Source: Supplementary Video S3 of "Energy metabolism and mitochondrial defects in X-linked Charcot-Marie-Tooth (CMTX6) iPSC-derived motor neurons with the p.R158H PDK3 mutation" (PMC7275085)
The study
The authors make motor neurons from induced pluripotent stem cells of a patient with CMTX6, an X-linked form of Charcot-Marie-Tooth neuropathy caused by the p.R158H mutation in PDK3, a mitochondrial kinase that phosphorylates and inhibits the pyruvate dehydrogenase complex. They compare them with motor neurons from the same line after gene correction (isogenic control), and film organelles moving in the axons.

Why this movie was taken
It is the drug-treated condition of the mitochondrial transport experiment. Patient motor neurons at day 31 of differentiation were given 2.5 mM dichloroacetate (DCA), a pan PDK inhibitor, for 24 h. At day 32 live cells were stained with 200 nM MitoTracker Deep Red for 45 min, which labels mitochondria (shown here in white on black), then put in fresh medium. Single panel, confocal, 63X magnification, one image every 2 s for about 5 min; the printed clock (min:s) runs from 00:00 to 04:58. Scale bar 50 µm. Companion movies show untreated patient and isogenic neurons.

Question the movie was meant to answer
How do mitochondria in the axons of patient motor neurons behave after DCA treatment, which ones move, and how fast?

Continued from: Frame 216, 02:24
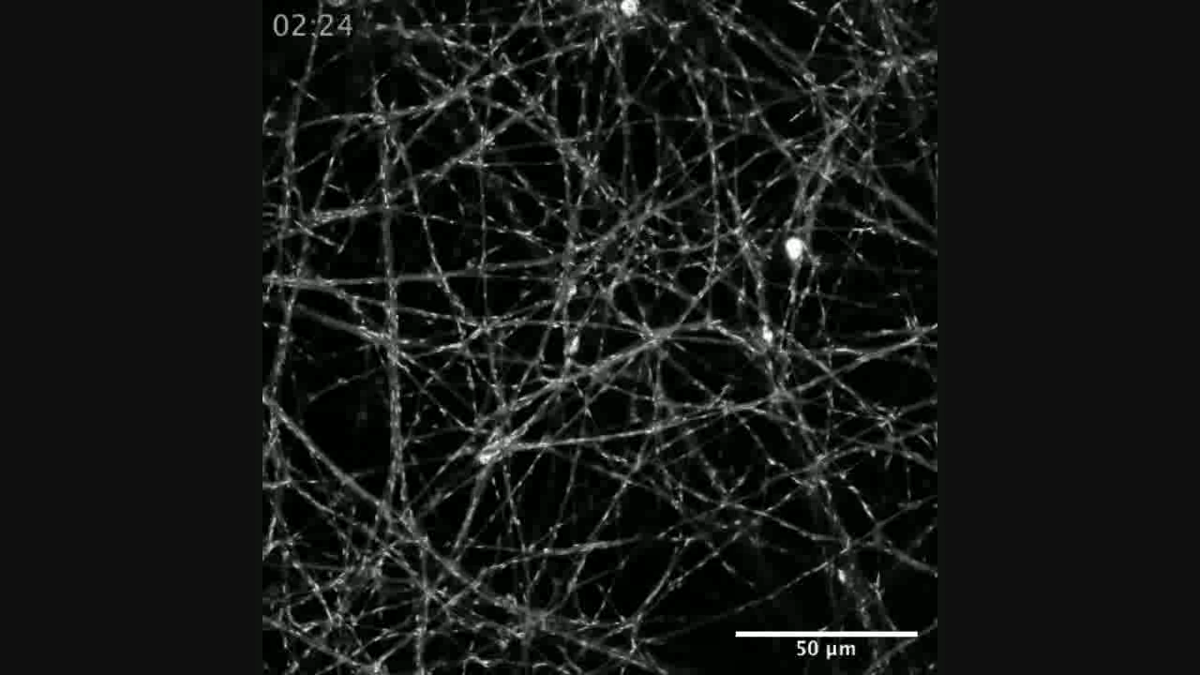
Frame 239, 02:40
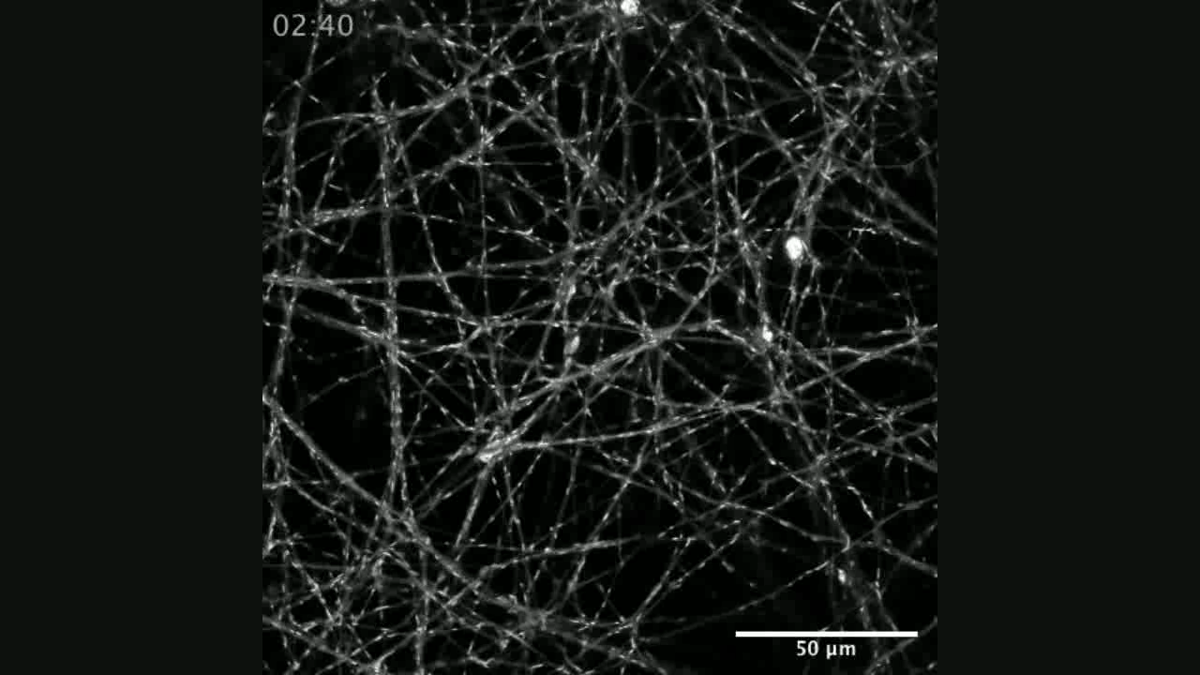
The leading mitochondrion on the thin oblique neurite keeps going, about 6 µm in 16 seconds, near 0.36 µm/s. It has now covered some 16 µm since 01:52 with little change of speed and no reversal. Such a long one-way run suggests that one motor type dominates on this mitochondrion, since balanced kinesin and dynein would more often give stalls and turns. Whether it heads for the axon tip or the cell body cannot be told. The fainter follower advances behind it, so the neurite carries at least two travellers in the same direction.

Along the thin neurites below the long central bundle most rods keep their arrangement, and the short pair beside the largest bright body has held for 136 seconds. The upper small central body is dimmer than at the start while the neurites around it keep their label, so the change is local rather than a sign of general depolarisation. Motility is clearly present after DCA; one film cannot show how much the drug contributes.

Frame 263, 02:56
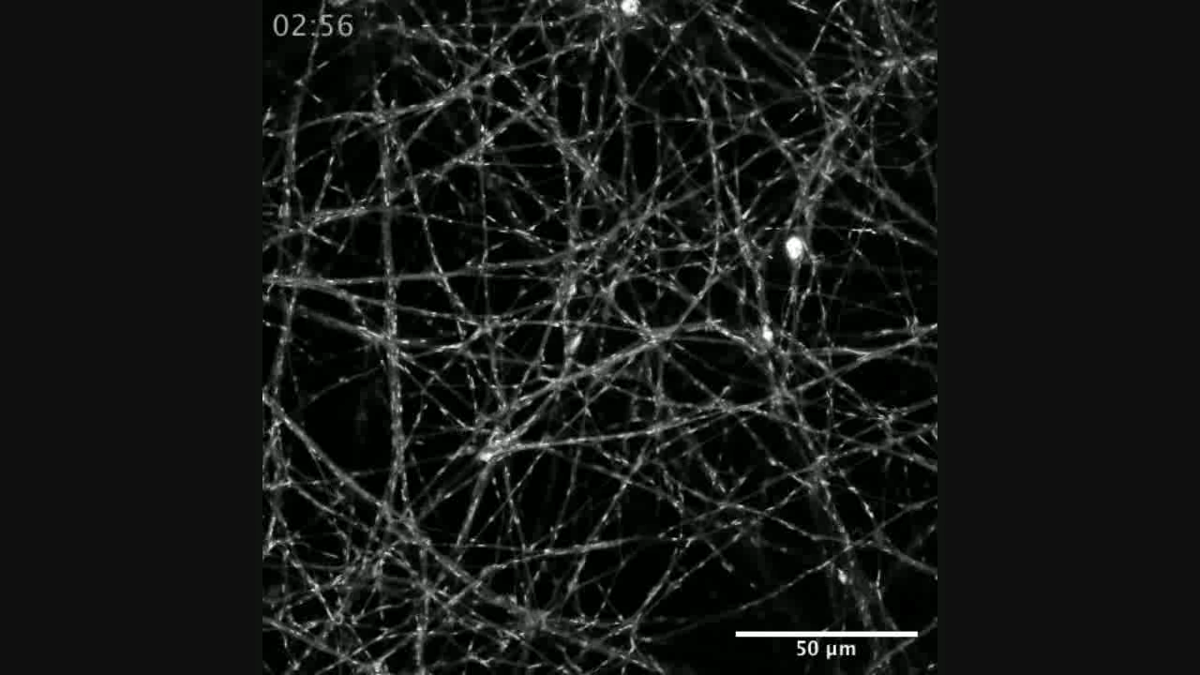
The mitochondrion on the thin oblique neurite ends its long run at about 02:44, where the neurite meets others, after roughly 20 µm in 55 seconds. It may have paused at the crossing or moved on along another path. Elsewhere one mitochondrion covers about 6 µm in 8 seconds, near 0.7 µm/s, and another sets off along a long bundle toward the crossing of several bundles, about 4 µm in its first 6 seconds. Runs therefore start and stop on separate neurites at different times, so transport is spread through the culture rather than confined to one active axon.

The stationary majority stays put, including the short pair beside the largest body. The mitochondria remain short and distinct, with no fusion or division that I can resolve, though small events would be hidden at this magnification. In other neurons, axonal mitochondria stay short partly because Drp1-driven fission outpaces fusion. Travellers and residents do meet here, so a lack of encounters is not the only possible reason.

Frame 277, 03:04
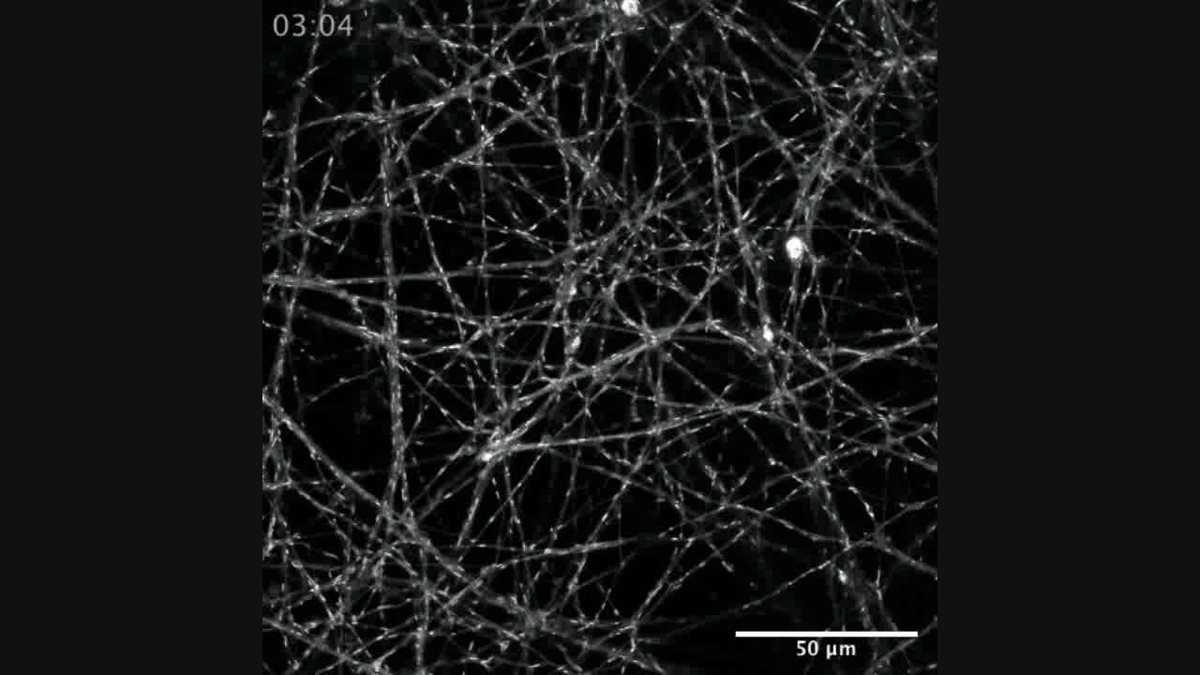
The mitochondrion on the long bundle has slowed almost to a halt, covering only about 2 µm in these 8 seconds, near 0.2 µm/s. A pause at this stage probably means that its motors have let go or met an obstacle; in a bundle it could also be held up among neighbouring organelles. On a neurite well above the largest bright body another mitochondrion keeps moving, about 4 µm in the same time, near 0.5 µm/s. Pausing is therefore a local event, not a change in energy supply across the whole culture, which should slow all of them together.

Most mitochondria are stationary, including the short pair beside the largest body, which has held for 160 seconds.

The persistent labelling needs care: MitoTracker Deep Red can bind mitochondrial thiols and remain after potential falls. The stable label shows that these mitochondria persist in the neurites and lets their movement be followed, but says little about whether DCA is sustaining their respiration.

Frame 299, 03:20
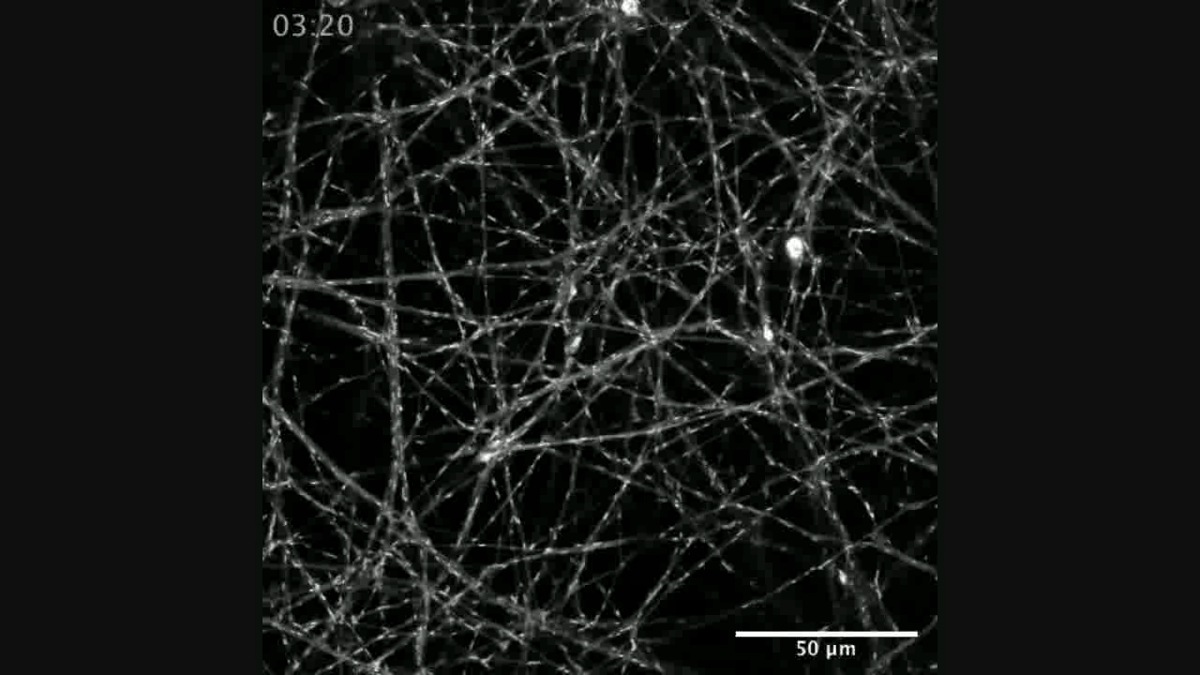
The paused mitochondrion on the long bundle restarts and runs about 9 µm in these 16 seconds, averaging 0.56 µm/s with its fastest stretch at the end. Together with its earlier start and stop, this is saltatory transport: a run, a pause of roughly 10 seconds, and another run in the same direction. On the thin neurite beneath the long central bundle a new mitochondrion covers nearly 6 µm in 8 seconds, near 0.7 µm/s. It follows the path taken by an earlier traveller and goes the same way, so this neurite is repeatedly used for transport.

The isolated oblique rod and the short pair beside the largest body keep their places. If the bright bodies were swellings that blocked transport, arriving mitochondria should pile up beside them, yet none visibly grows or gains a queue. Low traffic could fill a swelling too slowly to see, and whether these bodies formed before or after DCA is unknown.

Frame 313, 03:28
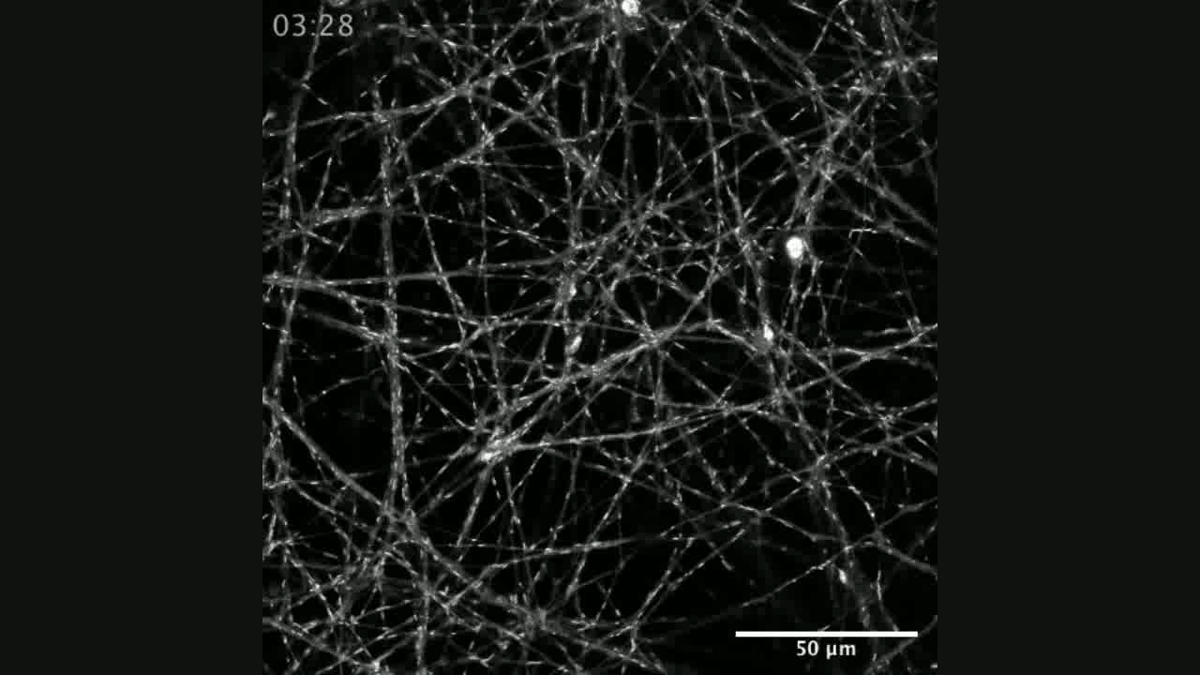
A bright mitochondrion sets out along a lone thin neurite that spans the dark gap beside a long straight bundle, moving about 0.3 to 0.4 µm/s toward that bundle. On another neurite one covers about 4 µm in only 4 seconds, near 1 µm/s, the upper range for mitochondria in other neurons. The mitochondrion on the long bundle comes to rest again by 03:24 where several bundles cross. Speeds differing this much in the same seconds point to control of each mitochondrion's motors and adaptors rather than one shared limit.

The short pair beside the largest bright body stays distinct and in place.

Spacing helps explain why a large stationary pool need not starve an axon. Neighbouring rods often lie only a few micrometres apart, and ATP, from its known diffusion rate, should cross that distance in well under a second. If DCA has raised ATP output, resident mitochondria could share it along the neurite without travelling, but this label cannot show whether they do.

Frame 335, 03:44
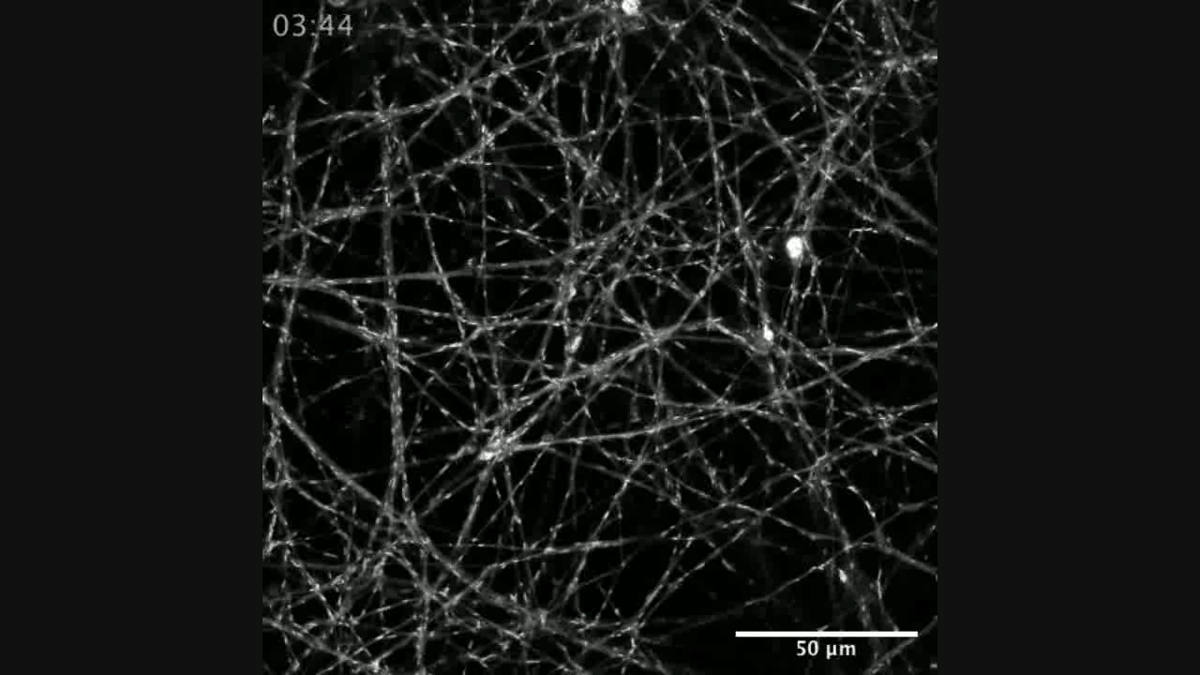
The mitochondrion on the lone thin neurite advances about 4 µm in these 16 seconds, slowing near 0.26 µm/s as it comes up to a resident mitochondrion that has been sitting on the same neurite. The slowing could be crowding in a slender process, where two organelles share little room, or an ordinary pause. Elsewhere another mitochondrion covers about 5.5 µm in 12 seconds, near 0.46 µm/s.

The cluster where the long central bundles converge keeps its place. In other neurons, mitochondria often pause at branch points, where energy demand is high and microtubules are rearranged. Here the cluster may simply be several neurites crossing, each with its own residents, since this label shows neither membranes nor microtubules. A mitochondrion earlier ran off from beside it, so traffic can leave the site while the cluster itself persists.

The pair beside the largest bright body also stays distinct and in place. Transport is active, but this interval alone adds nothing on DCA's effect.

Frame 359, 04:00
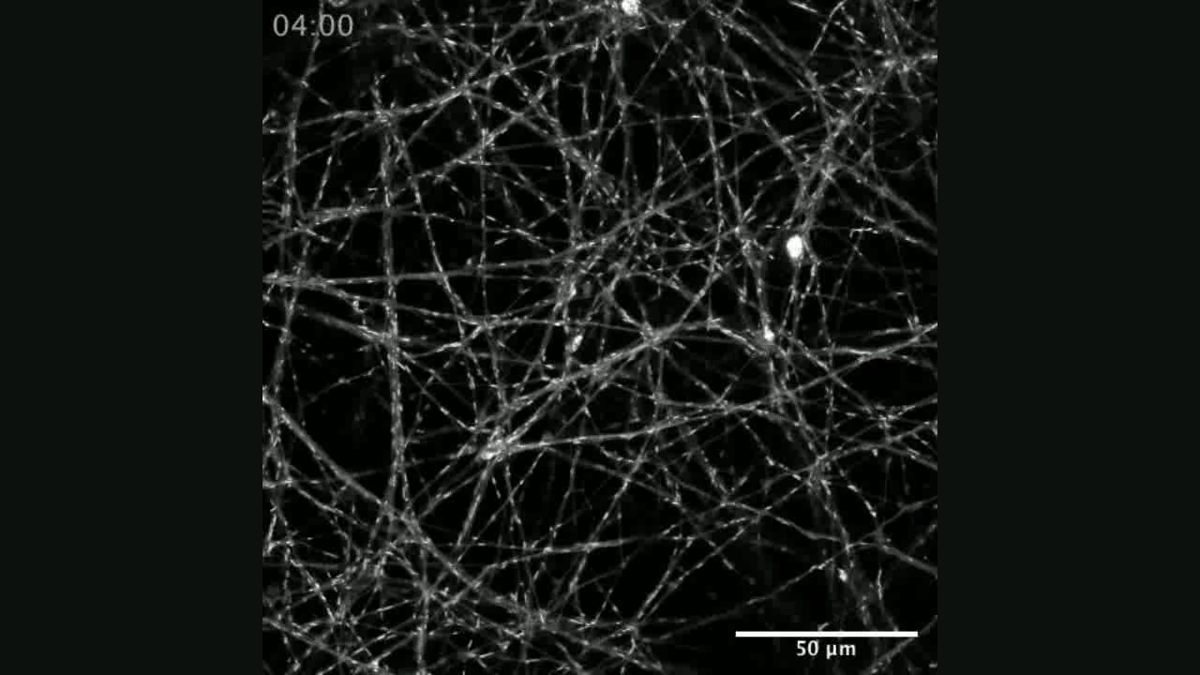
The traveller on the lone thin neurite meets the resident mitochondrion and gets by: one stays at the resident's site while one continues ahead, about 7 µm in 16 seconds, near 0.46 µm/s. Most likely the same mitochondrion passed the resident, though an exchange while they overlapped cannot be excluded. They do not remain joined, so the meeting leads to no lasting fusion. Even in so slender a process, a stationary mitochondrion leaves the microtubule track open.

How much PDK3 activity DCA has removed is unknown. PDK3 is the isoform least sensitive to DCA (PMC8395311), so inhibition at 2.5 mM could be partial. Still, DCA is reported to reverse the excess PDH phosphorylation and metabolic defects in CMTX6 patient cells (PMC8682796), so the treatment probably acts here. The neurons were moved to fresh medium before filming, and I do not know whether it contained DCA. Motility here fits a working energy supply but does not measure it.

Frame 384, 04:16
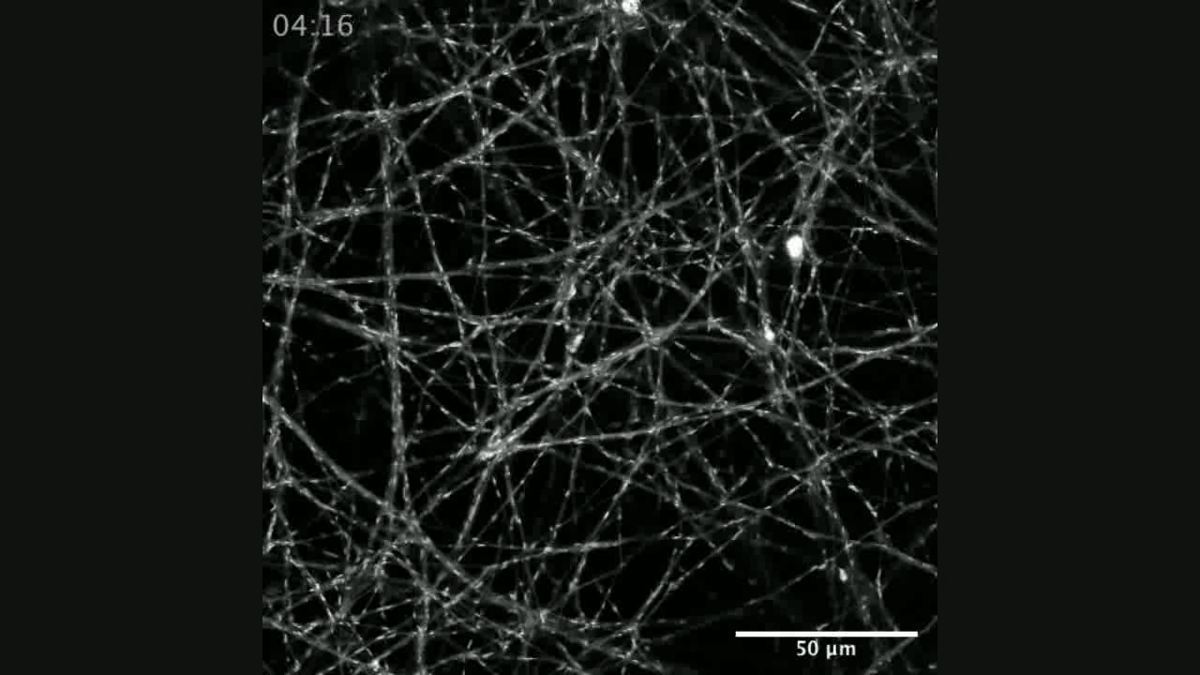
The traveller from the lone thin neurite speeds up to about 0.75 µm/s, covers some 6 µm in 8 seconds, and joins the long straight bundle at about 04:08, where it is lost among the mitochondria there. From 03:16 it has gone roughly 26 µm in 52 seconds, averaging 0.5 µm/s, with one slow phase near the resident. It accelerated after leaving that site, which fits a brief hindrance better than weak motors.

Not all movement is fast. A bright rod on another neurite has been creeping at about 0.07 µm/s since around 02:32. It could be a mitochondrion whose motors engage only briefly, or it could ride on a slowly shifting neurite or cytoskeleton.

The isolated oblique rod above the largest bright body has drifted less than about 1 µm in 192 seconds. The pool therefore spans a wide range of behaviour, from anchored through creeping to sustained runs.

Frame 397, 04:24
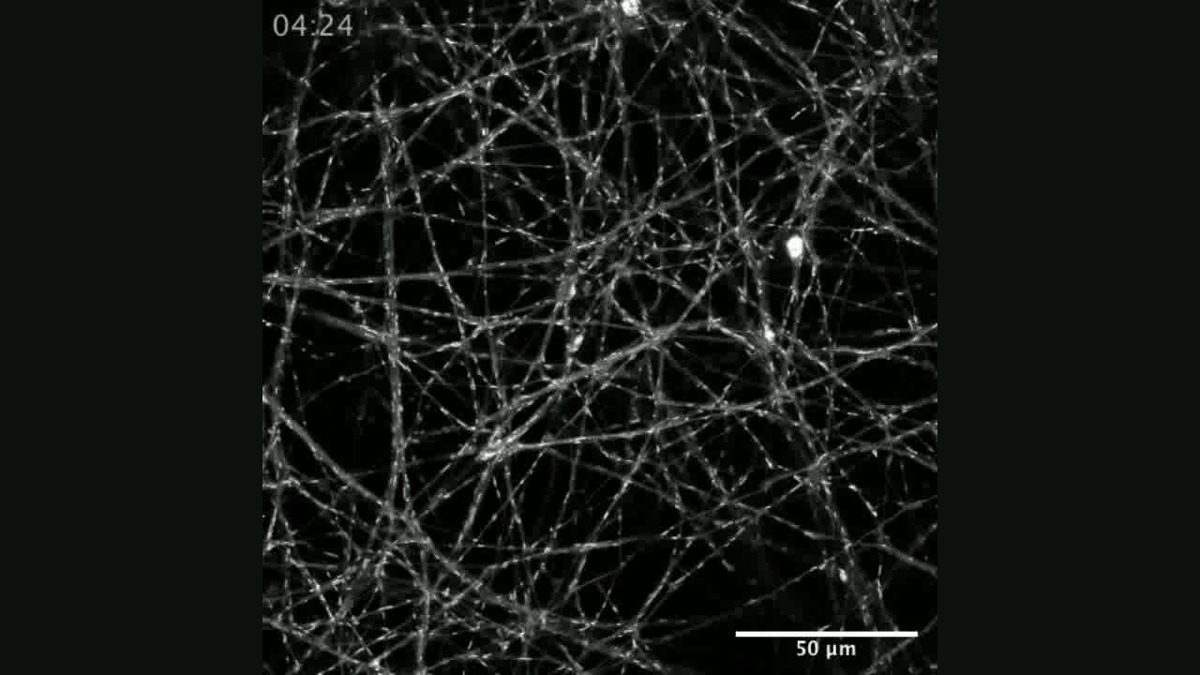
A mitochondrion races along a thin neurite on the side of the central mesh facing the largest bright body, nearly 8 µm in these 8 seconds, close to 1 µm/s. This is the neurite on which the first traveller of the film ran and paused, and the new one goes the opposite way. Traffic on this path is therefore bidirectional, which fits kinesin and dynein working on one uniformly oriented axonal microtubule array. Two neurites lying side by side would look the same, and which direction is outward remains unknown.

Most other mitochondria are stationary. The isolated oblique rod keeps its place and angle, and the small central bodies stay where they are. A mitochondrion that runs only a small part of the time will look stationary in most intervals, so stillness of a few well-isolated rods says little about how often DCA-treated mitochondria start to run; that needs counts across many traceable axons.

